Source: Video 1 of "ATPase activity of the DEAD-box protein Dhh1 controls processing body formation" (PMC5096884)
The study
Processing bodies (PBs) are membrane-less cytoplasmic assemblies of mRNA and mRNA-decay proteins that form under stresses such as glucose starvation. The authors study how the ATPase Dhh1, a PB component, relates to PB assembly and dynamics, comparing wild-type Dhh1 with mutants in living Saccharomyces cerevisiae and purified protein in vitro.

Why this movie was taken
It follows PBs over a longer period than photobleaching allows. dhh1∆ cells carry a plasmid expressing wild-type Dhh1-GFP (the single greyscale channel; bright = Dhh1-GFP, whether diffuse or in foci). Cells were glucose starved for 30 min to let PBs form, then treated with 50 µg/mL cycloheximide, a translation inhibitor thought to trap mRNAs on polysomes. Companion movies show solvent-only (DMSO) treatment and a Dhh1 mutant that cannot hydrolyse ATP. One field of many cells; each frame is a maximum projection of 8 z-planes 0.4 µm apart; 25 frames, 5 min apart, about 2 h. No scale bar or clock is visible in the frames supplied.

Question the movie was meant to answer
How does the distribution of Dhh1-GFP in starved cells behave over time after cycloheximide is added?

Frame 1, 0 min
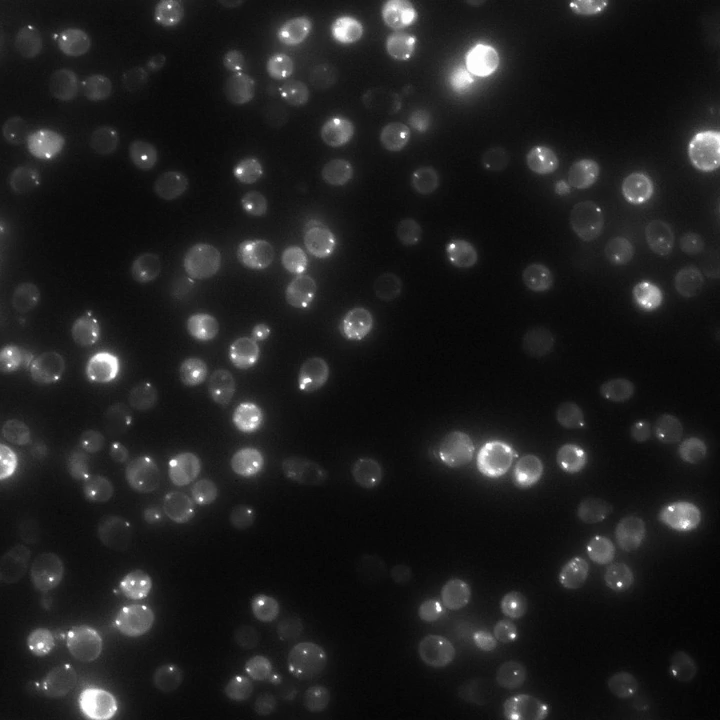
These starved yeast cells have gathered part of their Dhh1 into processing bodies, while the rest stays dissolved in the cytoplasm. Dhh1 binds mRNA together with ATP, represses translation and promotes decapping. From other work, glucose loss shuts down translation initiation within minutes, so ribosomes run off and the freed mRNAs, coated by Dhh1 and partners such as Pat1, condense into PBs. ATP hydrolysis, stimulated by Not1, is thought to let Dhh1 release RNA, so a PB may be a steady state of entry and exit rather than a fixed deposit.

Cycloheximide probes this by stalling elongating ribosomes and holding mRNAs on polysomes. If PBs need a continuing supply of free mRNA, they should shrink as Dhh1 returns to the cytoplasm; if they are inert, they should persist.

At this starting point most cells carry one to several compact Dhh1-GFP foci, many near the cell edge, where a large vacuole, the darker rounded area in many cells, probably confines the cytoplasm. Diffuse Dhh1-GFP remains around them, and a few cells show no clear focus. Overall brightness differs greatly between cells, probably through variable plasmid copy number, so each cell is best compared with itself over time.

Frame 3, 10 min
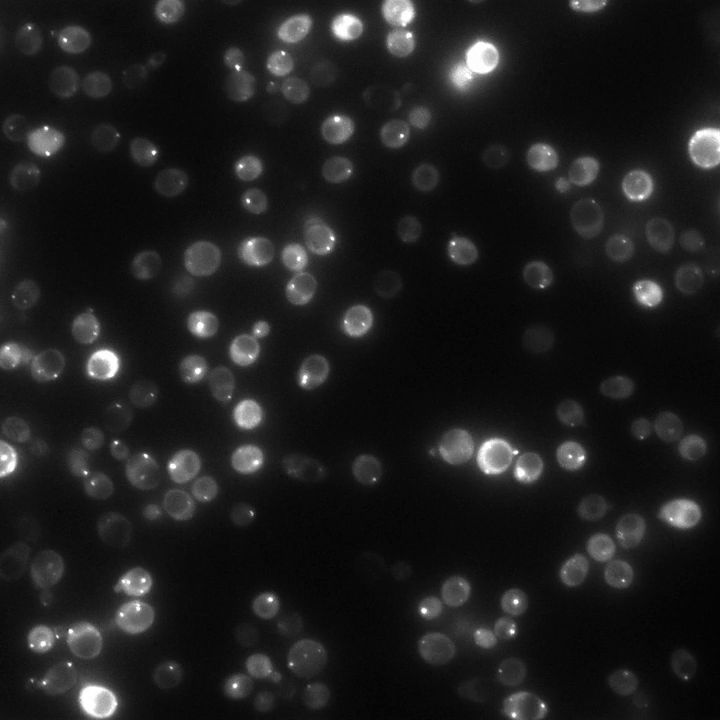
Many cells are now dissolving their processing bodies and returning Dhh1 to the cytoplasm. At 5 min most still carried clear foci, though some had already dimmed; by 10 min many have fewer or fainter ones, and the bodies together have lost about a third of their brightness. One bright cell that began with several foci had lost some by 5 min and now keeps only weak ones in an otherwise evenly filled cytoplasm. Its cytoplasm stays bright, which argues for redistribution rather than bleaching or loss of Dhh1-GFP.

The likely cause is an upset balance: Dhh1 and mRNA keep leaving, probably helped by ATP hydrolysis, while mRNAs caught on stalled polysomes no longer replenish the bodies. Because starvation has already reduced initiation, residual translation may trap mRNAs only gradually, which would fit a loss over minutes.

The response is uneven. A neighbouring cell keeps several bright bodies, perhaps because they were larger or because drug uptake varies. In the solvent-only companion movie the bodies do not fade over the same 10 min, so neither continued starvation nor the imaging explains this loss, and cycloheximide is the likely trigger.

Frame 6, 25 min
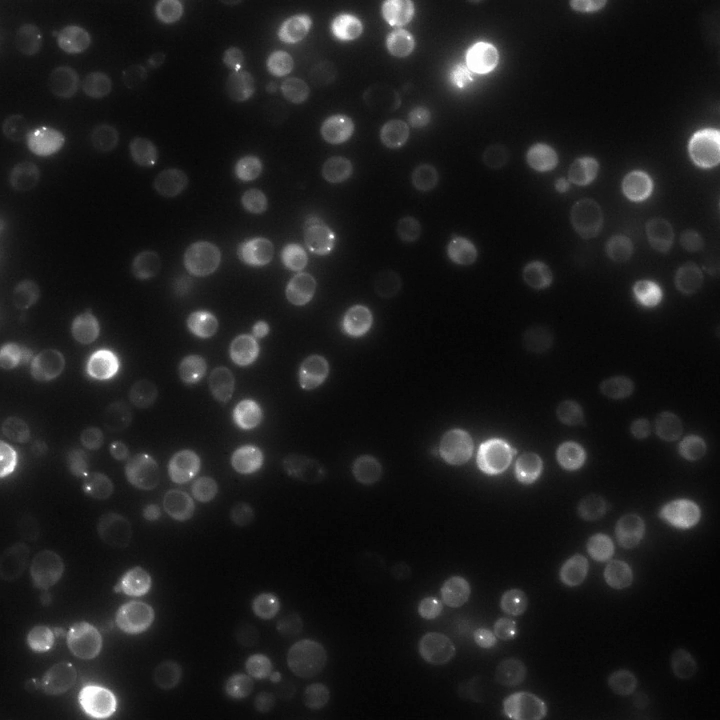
Dhh1 keeps draining out of processing bodies faster than it enters, and by 25 min many cells hold it almost entirely dissolved. Individual bodies dim over several minutes rather than bursting. In one faint cell a single body weakens through 15 and 20 min and is gone by 25 min, while a brighter cell with several bodies loses nearly all of them.

The bodies also shift position within the cytoplasm, so fusion could lower their number, but the survivors generally dim instead of growing, which favours dissolution. The cytoplasm stays comparably bright and the vacuoles stay dark, so bulk Dhh1-GFP loss or delivery to the vacuole is not apparent.

This gradual fading fits continuing Dhh1 and mRNA exit with too little free mRNA to replace it, though RNA itself is not seen here. Some cells, including small ones, still hold a compact body, so the delay is probably not explained by cell size or Dhh1 level alone.

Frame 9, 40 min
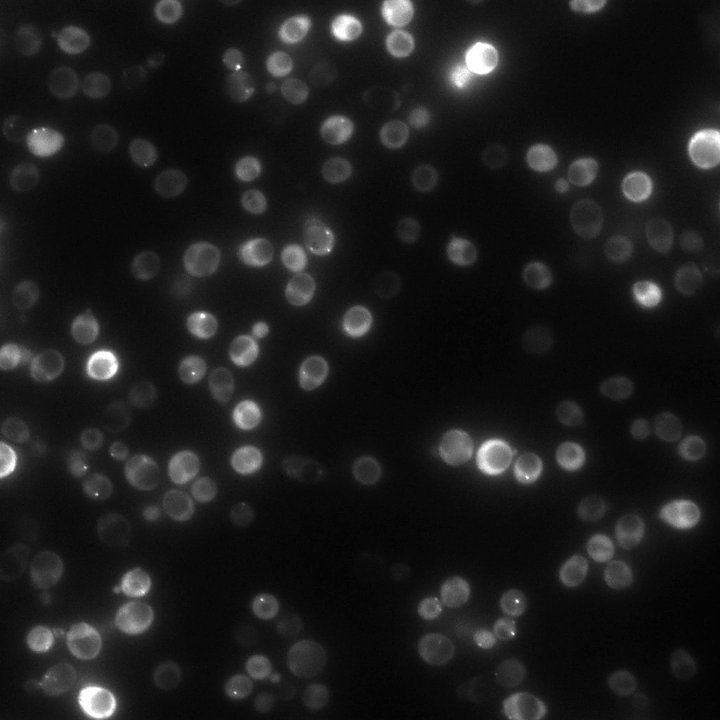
The slower cells are now dissolving their remaining processing bodies, leaving Dhh1 mostly diffuse in more of the population. In one cell, the body at its edge is bright at 25 min, weaker at 30, barely visible at 35 and gone by 40, while its cytoplasm stays similarly bright. Elsewhere, single bodies have dimmed but persist.

These survivors roam between frames. One moves across its small cell while staying compact, so it is probably not anchored, and its shrinkage looks like a net loss of molecules rather than disruption. Continued Dhh1 release with little new mRNA entering would produce this slow tail; larger starting bodies or less effective translation block could explain the stragglers.

A faint cell without a clear focus at 25 min shows a small one at 30 min that then changes position. It may have re-formed or moved back into the imaged depth, so a single blank frame does not prove dissolution; the population-wide decline is stronger evidence.

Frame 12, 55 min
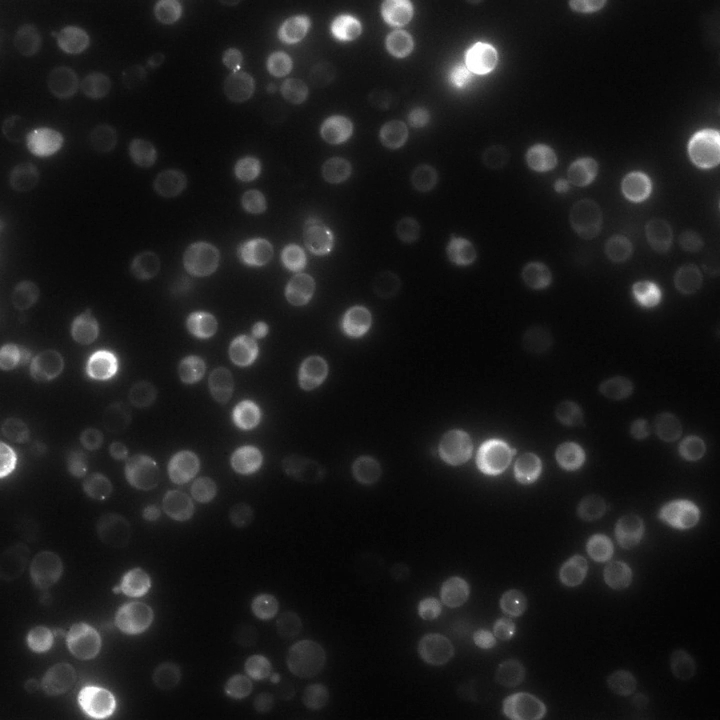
Most cells have now nearly finished emptying their processing bodies, so this interval is the slow tail of the response. One cell beside a large vacuole keeps a single edge body that loses about half its brightness between 45 and 50 min and is still there, as a small point, at 55. A faint cell's small body changes position at 45 min and is at or below the detection limit at 50 and 55; because the same cell also looked empty at 25 min before its body reappeared, this may be a body too weak or too deep to see, not a completed dissolution. In another small cell the body travels around the cytoplasm but is still there, so movement and dissolution are separable.

Fate seems partly set by the whole cell: one cell holds several bright edge bodies throughout, while a dim cell that had several at 40 min has lost them by 55. Shared conditions such as ATP supply, drug uptake or residual translation could decide how fast Dhh1 leaves relative to mRNA supply. Cytoplasmic Dhh1-GFP stays comparably bright, still favouring release over degradation.

One very faint cell meets a different fate: its thin rim of cytoplasm around a large dark interior collapses into a small compact remnant between 50 and 55 min. It probably lost its vacuole or died, and its neighbours stay in focus and unchanged.

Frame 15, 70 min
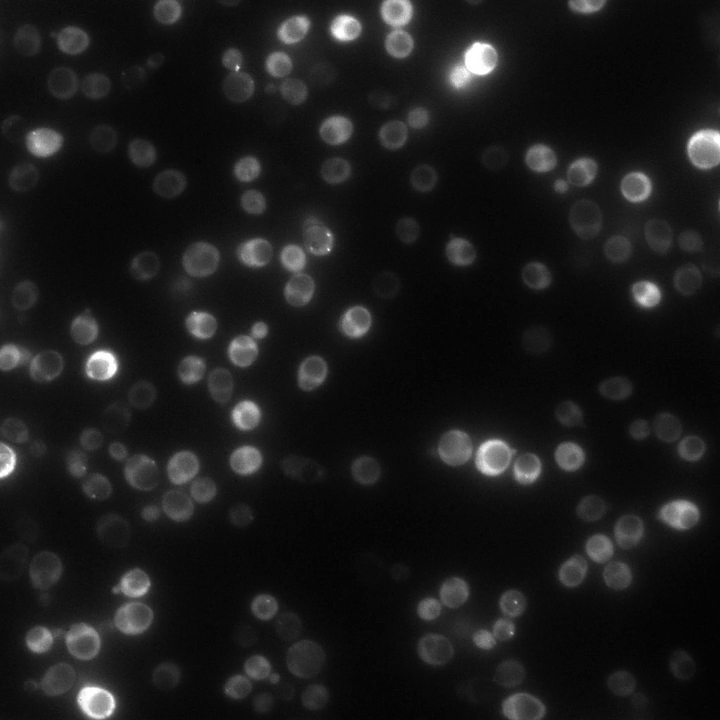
The last processing bodies are still losing Dhh1, so most cells now hold it almost wholly dissolved. In a small round cell, a central body is distinct at 55 and 60 min and then fades to a weak point by 70. Another cell's body shifts position at 60 and 65 min and is only a faint speck at 70. The remnant beside the large vacuole dims further but persists, so final disappearance can be slow. The faint cell that looked empty at 50 and 55 min shows a weak speck again at 65 and 70, at a different place each time; its body may never have dissolved fully, though the signal is close to the detection limit.

The cytoplasm does not visibly brighten, as expected when such small bodies release little Dhh1 into a large pool.

Persistence remains cell-specific: the cell with several edge bodies still holds them, and a bright body remains where a small cell meets its larger neighbour. These cells may have weaker drug uptake, low ATP or residual free mRNA, which this movie cannot separate. Specks flickering in very dim cells are likewise weak evidence for new assembly.

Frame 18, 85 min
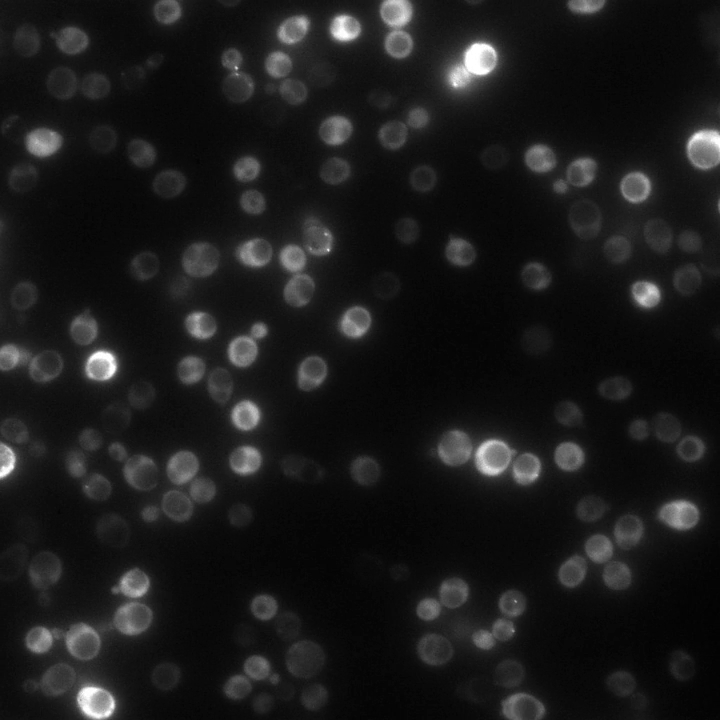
By now, the few cells still dissolving processing bodies are completing the process, while the rest sit at a new steady state with Dhh1 almost entirely dissolved. In a cell with a large vacuole, the edge body has shrunk to a weak point by 75 min and cannot be told from the cell's edge at 80 and 85. In a small, dim cell, the body is likewise faint at 75 min and gone from its place at 80; only an ill-defined brighter patch is seen elsewhere in that cell at 85. Both had been dimming for several frames, which makes dissolution likelier than a brief loss of focus.

A nearby cell's body moves from one side of the cytoplasm to another but survives, though weak, again separating movement from loss.

The many emptied cells show no general reassembly although they remain starved, consistent with mRNA staying trapped on stalled polysomes. The cell with several edge bodies still resists. The body where two cells meet persists but is dimming, and a second, fainter one now lies beside it. A focus now seen in the blurred neighbour of a very bright cell appears in this frame only and may reflect a focus change rather than new assembly.

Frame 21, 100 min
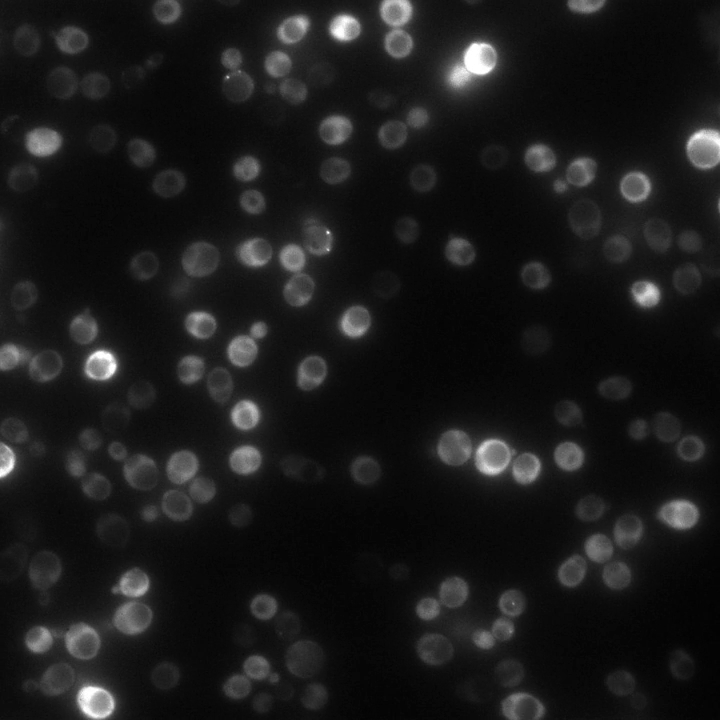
The population stays at its dissolved steady state, while a few resistant cells rearrange or keep losing their last processing bodies. In two neighbouring small cells, bodies still distinct at 85 min are weaker but detectable at 100, extending the slow tail of Dhh1 release.

The cell with several edge bodies changes unevenly. Its upper body is about twice as bright at 95 and 100 min as at 85, while the lower body on the same side dims by roughly a sixth and a smaller one on the opposite side fades to about half. The upper body had been just as bright at 65 min before falling back, so this looks like a recurring fluctuation, probably from moving in depth within a projection that need not span the whole cell. Net recruitment or fusion cannot be excluded, but neither is seen.

The body I placed where two cells meet now lies farther along the larger cell's edge together with a second, fainter one, so both probably belong to that cell and are mobile. The focus in the blurred neighbour of the very bright cell has faded again, giving no support for lasting reassembly.

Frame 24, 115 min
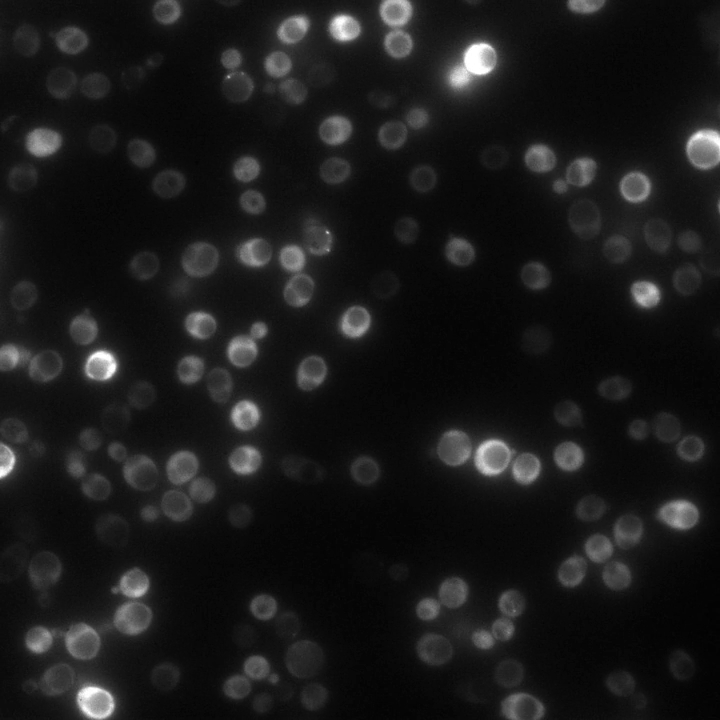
The population holds its dissolved steady state through the last 15 minutes: Dhh1 remains spread through the cytoplasm of almost every cell, with no general return of processing bodies. In most cells the cytoplasm stays similarly bright and the vacuoles stay darker, so the endpoint still looks like released Dhh1 rather than destroyed Dhh1.

The main resistant cell keeps two bodies on the same side throughout, but both are about a quarter to a third weaker at 115 min than at 100. Its cytoplasm also dims by about a tenth, more than in typical cells, so the whole cell may be losing signal or leaving focus, while its bodies lose more. The upper body's brightening has not continued, which again fits a depth change better than sustained recruitment. The mobile body at the edge of another larger cell has also shifted slightly and dimmed, but survives.

Overall, these bodies behave as exchanging assemblies that probably need a supply of free mRNA, which stalled polysomes would withhold. The few holdouts show that loss is not complete in every cell. In the solvent-only companion movie most cells still carry bodies at this time, which attributes the loss to cycloheximide. In the ATPase-mutant companion movie bodies fade more slowly, which supports a role for ATP hydrolysis in release.

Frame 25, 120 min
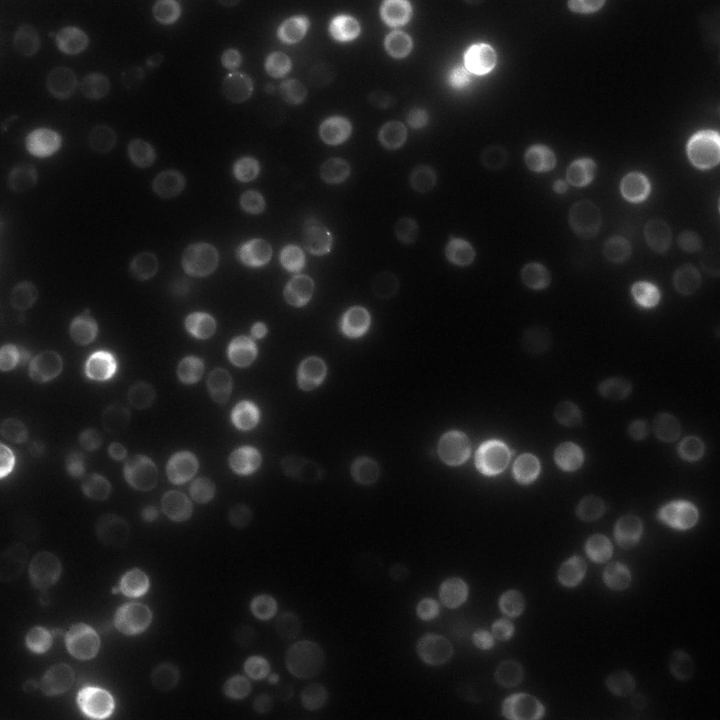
The population ends the movie at its dissolved steady state: over these last five minutes almost every cell keeps Dhh1 spread through its cytoplasm, and no cell convincingly rebuilds processing bodies. The main resistant cell still holds its two edge bodies. Both look about a tenth fainter, but one interval cannot separate slow Dhh1 loss from a small depth change. The other larger holdout keeps small bodies along its edge, slightly displaced, so they remain mobile.

The stable endpoint suggests that the factors favouring dissolution still hold, probably because stalled polysomes keep mRNA out of the bodies even though glucose is still absent. Dhh1 itself is still plentiful in the cytoplasm, so its abundance alone does not sustain the bodies. The main holdout began with ordinary brightness and the other is dimmer, while much brighter cells emptied completely, so high Dhh1-GFP expression does not explain their resistance; poor drug uptake or slow ATP-dependent release remain guesses.

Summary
Dhh1, mRNA and other decay factors gather into processing bodies when glucose loss frees mRNAs from ribosomes. These bodies probably persist only while mRNA entry balances ATP-assisted release, and cycloheximide upsets that balance, probably by holding mRNAs on stalled polysomes.

At 0 min, about 85% of the measurable starved cells carried one to several Dhh1-GFP bodies within a diffuse cytoplasmic pool. Bodies dimmed or disappeared in many cells by 10 min. By 25 min about a third of cells still had a clear body, and the bodies together had lost roughly three quarters of their brightness. Remaining bodies usually faded over several minutes, often while moving. A slow tail of dissolution followed from 40 to about 85 min, then a nearly steady state lasted to 120 min. At least two cells still held bodies at the end.

Most cells kept a comparably bright cytoplasm and darker vacuoles. Cytoplasmic signal fell by roughly 15 to 20% over two hours, about as much as in the solvent-only movie, so it is probably bleaching, and the bodies' loss is best read as release of Dhh1, not its destruction.

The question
After cycloheximide, wild-type Dhh1 shifts from processing bodies into the diffuse cytoplasm and stays there, although a few cells resist. The movie answers this descriptive question clearly. The frames at 0, 10 and 25 min show the main loss; those at 70, 100 and 120 min show the slow tail and lasting endpoint without general reassembly.

The companion movies supply the controls. With solvent alone, the share of cells with bodies only falls from about 83 to 73% over two hours, so cycloheximide, not continued starvation or imaging, drives the loss. With the ATPase mutant, the bodies take about 55 min to lose half their brightness, against about 15 min here, and some remain. This supports ATP hydrolysis by Dhh1 speeding release, although dissolution still proceeds without it; each condition is one field. The mRNA part stays inferred, since neither RNA nor polysomes are labelled. Other work explains the effect by mRNAs trapped on polysomes no longer entering the bodies (PMC6366900), and glucose-starvation bodies marked by another component, Lsm4, also dissolve in cycloheximide (PMC4522596).

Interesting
1. A few cells retain bodies, including one of ordinary brightness with two edge bodies at 120 min. They may take up less drug, have low ATP or contain aged, less exchangeable bodies. Persistence is certain, its cause unknown. Combine an ATP sensor and a translation reporter with photobleaching of these bodies.

2. Surviving bodies wander and can vanish for a frame and return. In the main holdout one body doubled in brightness between 85 and 100 min, but had been as bright at 65, while its companions dimmed. Movement is clear; depth change is the simplest reading, and fusion is a guess, since five-minute projections hide collisions. Fast three-dimensional imaging with an mRNA label would test it.

3. Two very faint cells fail in different ways. One near the field edge loses more than half of its cytoplasmic signal gradually and is only a thin arc by 100 min. Another, a rim around a large dark interior, collapses abruptly to a small remnant between 50 and 55 min while its neighbours stay in focus. Cell death or vacuole rupture is likely for the second, and detachment or refocusing is possible for the first. The changes are clear, their causes are not. Add a viability dye, a vacuole-membrane marker and brightfield imaging.

